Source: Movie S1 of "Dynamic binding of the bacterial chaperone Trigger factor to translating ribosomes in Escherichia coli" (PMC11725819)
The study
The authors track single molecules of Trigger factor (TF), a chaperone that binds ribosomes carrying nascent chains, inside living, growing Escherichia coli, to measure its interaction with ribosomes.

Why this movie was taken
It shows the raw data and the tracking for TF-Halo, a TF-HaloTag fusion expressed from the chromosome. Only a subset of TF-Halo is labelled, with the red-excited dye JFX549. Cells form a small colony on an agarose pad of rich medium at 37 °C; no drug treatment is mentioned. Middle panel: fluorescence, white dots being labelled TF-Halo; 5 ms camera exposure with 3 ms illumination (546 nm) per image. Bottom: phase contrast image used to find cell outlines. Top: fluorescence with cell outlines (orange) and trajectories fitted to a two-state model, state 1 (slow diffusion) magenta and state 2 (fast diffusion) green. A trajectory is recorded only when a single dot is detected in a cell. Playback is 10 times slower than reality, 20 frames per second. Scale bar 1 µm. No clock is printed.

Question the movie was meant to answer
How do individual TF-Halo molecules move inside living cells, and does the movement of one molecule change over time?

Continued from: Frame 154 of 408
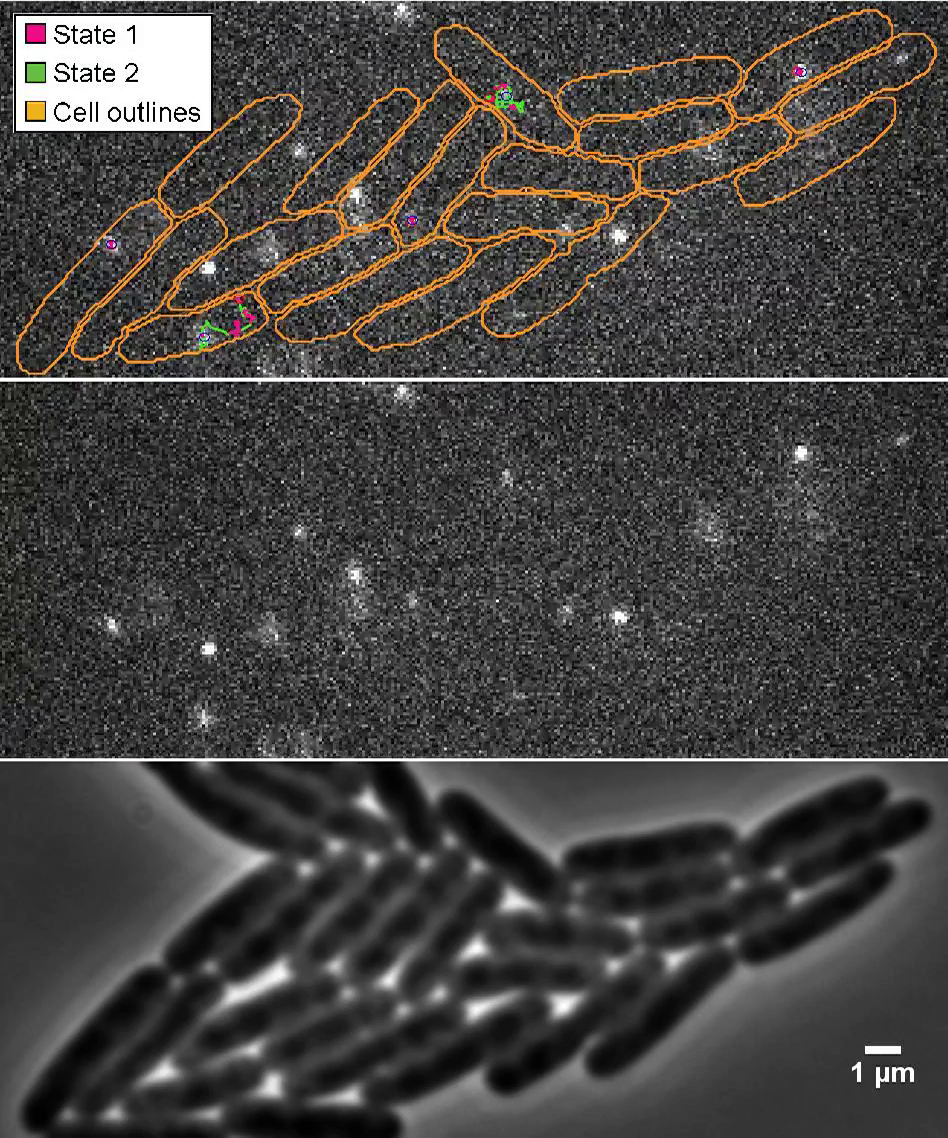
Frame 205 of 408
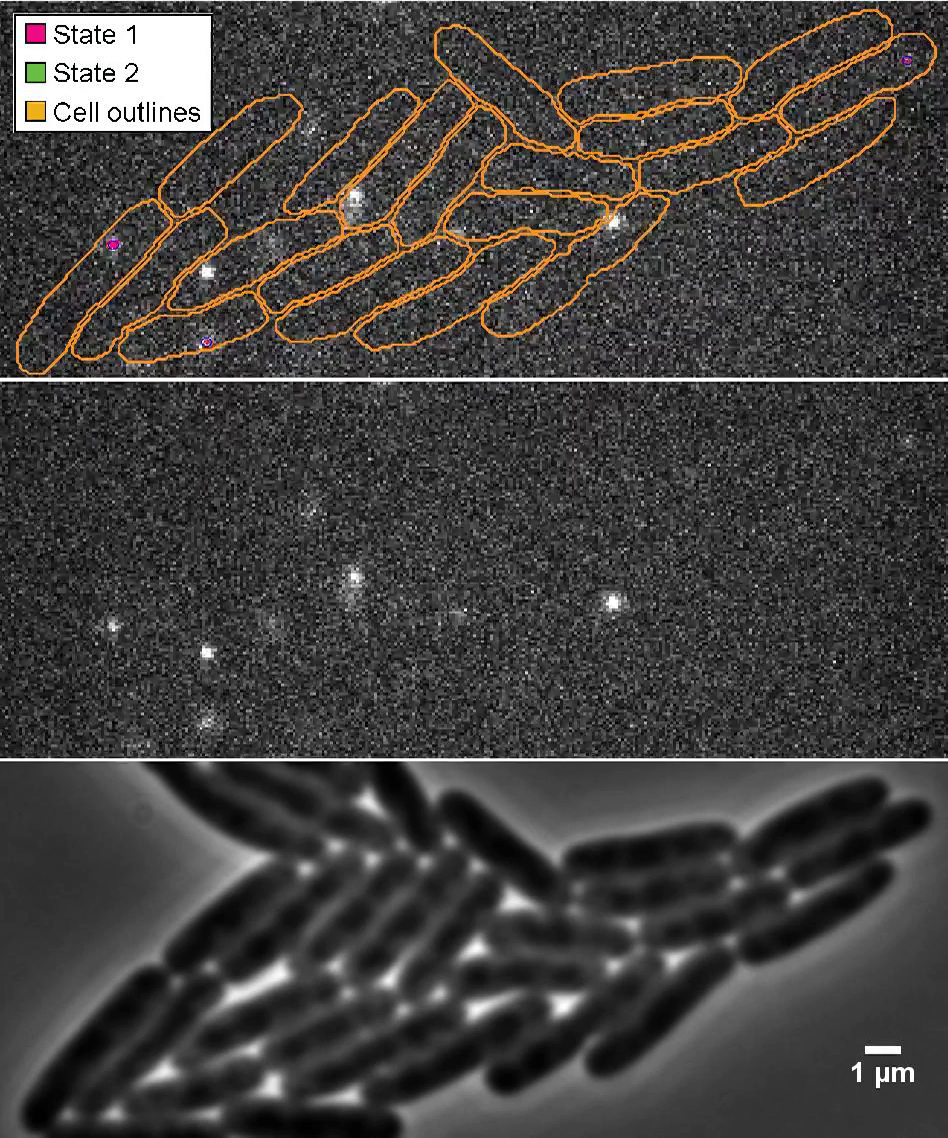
Trigger factor molecules are now mostly in long slow episodes, as expected for chaperones staying on translating ribosomes. The lower-cell TF-Halo that had just run almost 1 µm stays near its new site for most of these 255 ms. Its signal briefly fails, then a new state 1 track starts at the same place, consistent with recapture, though the gap leaves identity and dwell time uncertain. The far-left molecule stays local, within about 0.1 µm, in state 1, and the slanted central one holds for about 200 ms more, with one shift of about 0.25 µm, before its signal ends.

The upper-edge chaperone vanishes soon after its fast roaming, and the upper-right one disappears while still compact and in state 1, so it probably bleached in place and its release was not seen. In the right-hand cell beside it, a diffuse signal condenses into a bright compact spot, drifts for several tens of milliseconds and is lost, suggesting a mobile chaperone slowing. A second TF-Halo at that cell's pole, already there, then becomes trackable in state 1.

In one left-central cell, a diffuse signal keeps its position beside a steady compact spot. It may therefore be a slow, defocused molecule, so blur alone does not prove mobility.

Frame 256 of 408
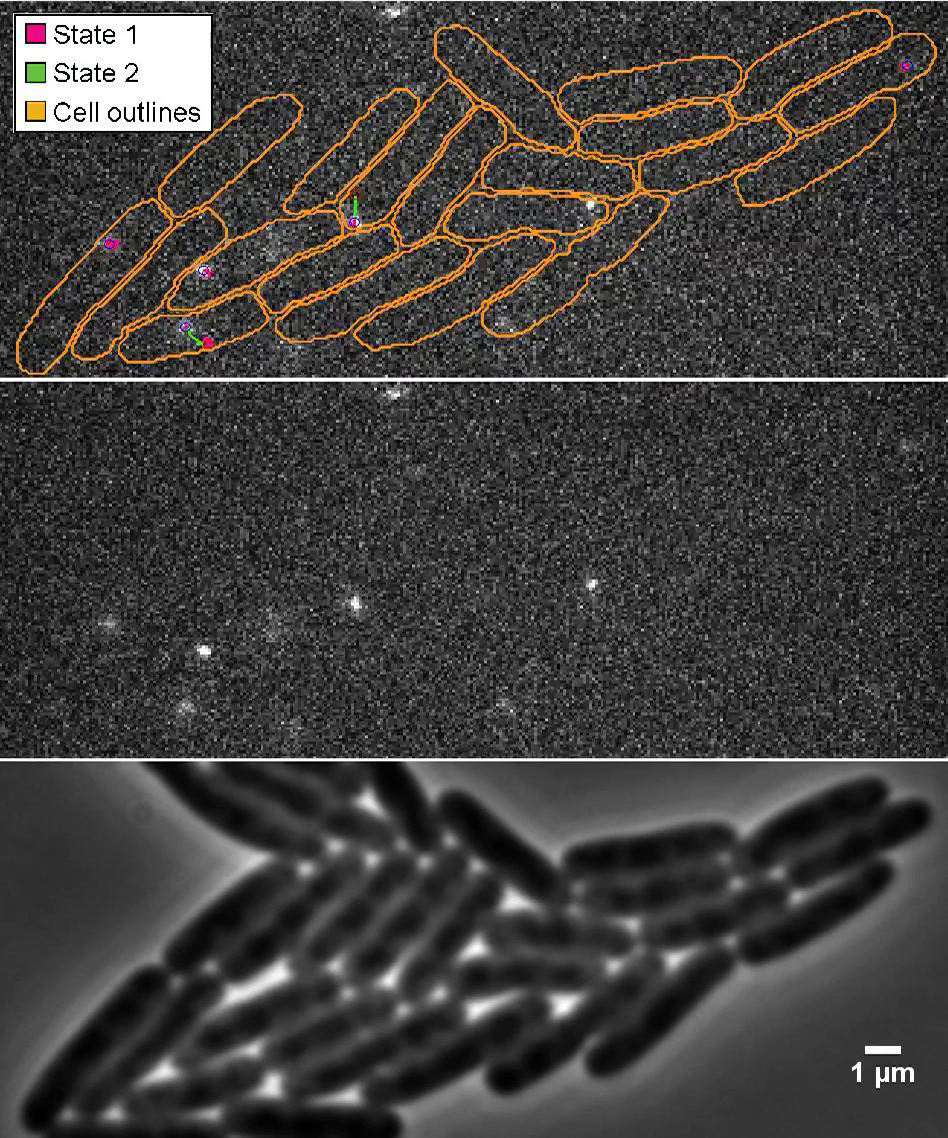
A Trigger factor in the lower cell appears to leave its ribosome again. It stays local in state 1 for about 200 ms, then moves roughly 0.6–0.7 µm with state 2 steps. In the small cell near the colony's middle-left, the fitted track shows the opposite change: a fast 0.7 µm step, then a state 1 dwell of about 200 ms, consistent with capture. However, that cell began with a compact signal and a diffuse one, and the dwell lies where the diffuse one was, so the "step" probably joins two molecules.

The far-left chaperone remains anchored in state 1 for about 0.6 s since tracking began, so some ribosome engagements probably last at least that long. The left-central compact TF-Halo also becomes tracked in state 1 although its diffuse neighbour persists, so a "single detected dot" need not mean a lone molecule.

Beside a central-right cell junction, the bright TF-Halo of the diagonal cell dims, shifts about 0.4 µm and is lost. In the central cell next to it, another molecule appears at several sites up to 0.5 µm apart, blurs, and shows up compact again at the end, as expected of a mobile chaperone. Short state 2 tracks in that cell and in the slanted central cell show further fast molecules.

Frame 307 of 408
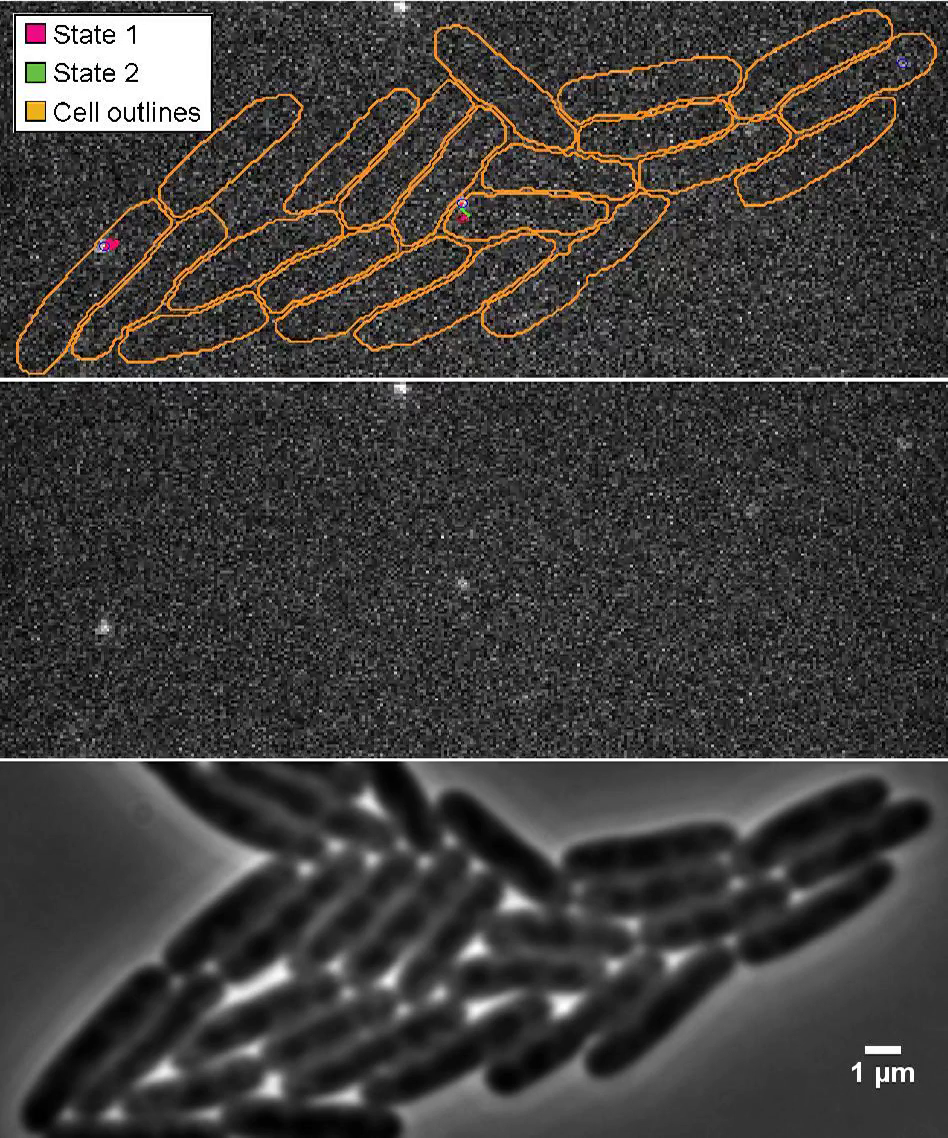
Slow Trigger factor episodes persist here, but bleaching is probably ending more of them than release. The far-left TF-Halo has now stayed local, mostly in state 1, for about 0.85 s of tracking, drifting only about 0.2 µm. This fits one long ribosome engagement, though unresolved release and rapid rebinding nearby would look similar. The left-central molecule is lost abruptly while still bright and in state 1, as when a dye bleaches, so its dwell is cut short. The one in the small middle-left cell instead flickers for about 30 ms after its state 1 track ends and then vanishes, so its ending is unclear.

The lower-cell TF-Halo does the opposite: it roams back and forth in state 2 for about 110 ms before disappearing, strengthening the case that it had left its ribosome.

In the central cell, the compact spot at one end is lost, while a faint haze at the other end, more than 3 µm away, condenses into a compact TF-Halo. It holds in state 1, shifts about 0.4 µm with a state 2 step, then stays local again, suggesting capture followed by brief release and recapture. A compact spot also emerges in a right-central cell, consistent with capture, dye recovery or a return to focus.

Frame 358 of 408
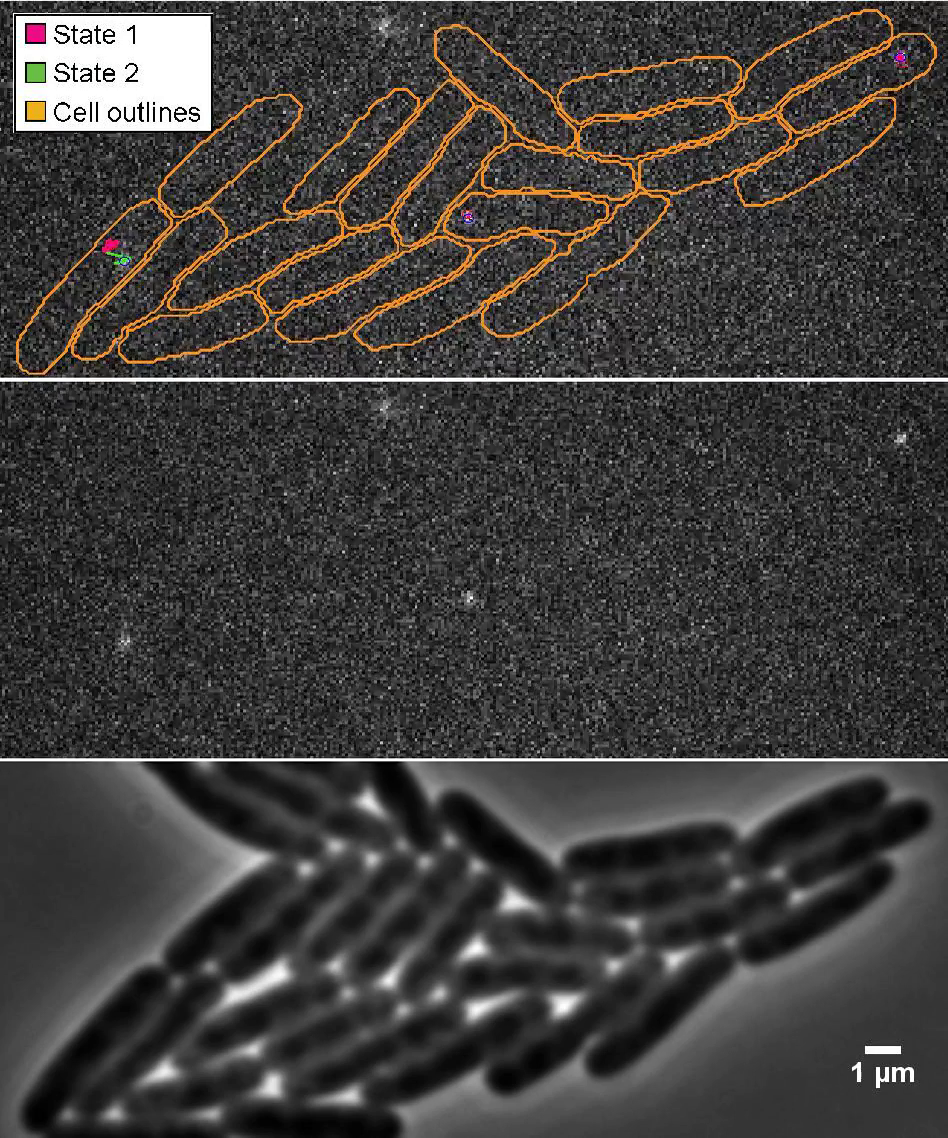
A Trigger factor in the far-left cell has probably been released after the longest engagement in this movie. It stays in state 1 for most of this interval, about 1.0 s of tracking in all, then moves roughly 0.6 µm in state 2 across the cell and lingers there. A compact spot sat at this site in every image since the start, so the stay may have lasted about 1.7 s; its arrival was not seen, so either value is a minimum. The signal had faded by about half and crept 0.2–0.3 µm beforehand, perhaps by tilting out of focus. It still fluoresces after the move, so this dwell ended by movement rather than bleaching, although an earlier brief release and rebinding could be hidden within it.

In the central cell, TF-Halo fades into an intermittent faint haze for over 150 ms, then a compact state 1 spot appears about 0.3 µm away for the last few images. This suggests recapture after free diffusion, but defocus, dye blinking or a different molecule could look the same.

The right-hand pole molecule becomes compact and holds in state 1 for over 200 ms. The right-central one, local for about 0.3 s, dims, shifts about 0.4 µm, lingers for some 50 ms and vanishes after a few state 2 steps, so whether it was bound at the end is unclear.

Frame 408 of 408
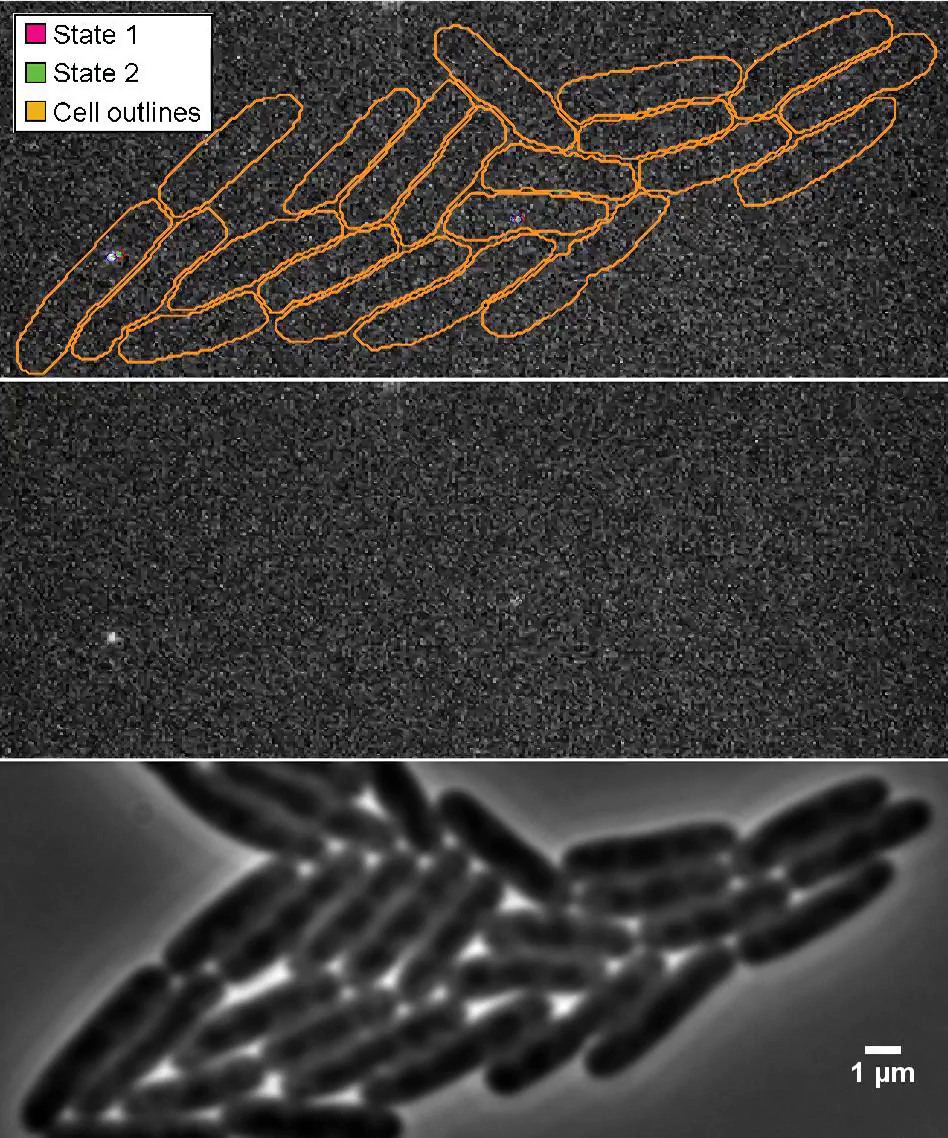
The far-left TF-Halo does not simply settle after its long engagement. Over these 250 ms it alternates between faint haze and a compact spot. It first returns for about 50 ms, hopping some 0.4–0.5 µm out and back largely in state 2, and is compact again in the last images within about 0.3 µm of that place. Mostly free motion with brief encounters with ribosomes would fit, but a molecule drifting in and out of focus would look similar.

The central-cell chaperone leaves its compact state 1 position, appears about 0.6 µm away, fades, is briefly tracked again near the opposite side of the cell, and a dim tracked spot ends about 1.3–1.4 µm from its start. Free diffusion is likely if this is one molecule. The right-hand pole TF-Halo mostly stays local for over 200 ms more, then vanishes without a visible escape, probably bleached.

Few labelled molecules remain after 2 s. The movie supports individual chaperones alternating between slow and fast motion, with widely varying dwells; bleaching and defocus truncate many, so true binding times require statistics over many tracks.

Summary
Trigger factor (TF) cycles on and off ribosomes, shielding emerging proteins, so a bound TF should move slowly and a free one fast. Over about 2 s these *E. coli* showed no visible growth, while individual TF-Halo molecules changed mobility independently in different cells. In the first 0.3 s, a lower-middle-cell molecule alternated several times between fast steps and slow pauses of about 25–50 ms. The trackable molecule in the slanted upper-edge cell shifted about 0.6–0.7 µm at roughly 0.3 s, stayed near its new site for about 0.3 s, then moved back about 0.7 µm at 0.63–0.65 s and roamed on. From about 0.5 to 1.5 s, several molecules stayed local in state 1 for hundreds of milliseconds, while one lower-cell molecule alternated between dwelling and roaming. The far-left molecule held for about 1.0 s while tracked, then moved about 0.6 µm at roughly 1.7 s. Signals dwindled throughout, probably mainly through bleaching, leaving two tracked spots by 2.03 s. Binding and release are inferred from mobility.

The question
The movie answers this partly. TF-Halo molecules either stay within about 0.1–0.2 µm for tens to hundreds of milliseconds or cover 0.4–1 µm in a few images, and apparently single molecules do switch between these behaviours. The clearest evidence is the slanted upper-edge molecule: anchored in frame 33, displaced by 65, settled in 103, roaming by 154. The far-left molecule (256–358) adds a long dwell ending in movement. Frames 11–60 show repeated fast-slow switching in the lower-middle cell, with pauses too brief to be secure. Ribosome binding is not shown directly here. However, in the paper's companion movie of the FRK/AAA mutant, which other work shows cannot bind the ribosome [PMC9452904], nearly all tracked motion is state 2, which supports reading state 1 as binding. Blur, tracking gaps and bleaching prevent reliable lifetimes from this movie.

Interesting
Some TFs may stay bound longer than their tracks show. A far-left compact spot is present at nearly the same site in every image from frame 1 to 341, before and during tracking, and never shifts more than about 0.15 µm between images, suggesting about 1.7 s. Confidence is moderate, since identity rests on position and steady brightness. Dissociation half-times reported from other work run from about 1.7 s to tens of seconds [PMC9452904], so such a stay is plausible. Sparser labelling and spaced illumination would separate dwell from bleaching.

TF may rebind locally. The far-left signal twice became compact near one place after release, perhaps because neighbouring ribosomes in a polysome recapture it. Confidence is low, because those short tracks are largely state 2 and focus drift looks similar. Three-dimensional tracking with labelled ribosomes would test this.

A diffuse signal stayed beside a compact spot in the left-central cell from early in the movie to about 1.4 s. Averaged over neighbouring images it keeps its centre to within about 0.3 µm and broadens into a disc, as a slow molecule out of focus would. I am fairly sure that it persists, and moderately sure that it is defocused rather than roaming. Depth-resolved imaging would decide, and show whether blur hides slow molecules from the two-state fit.

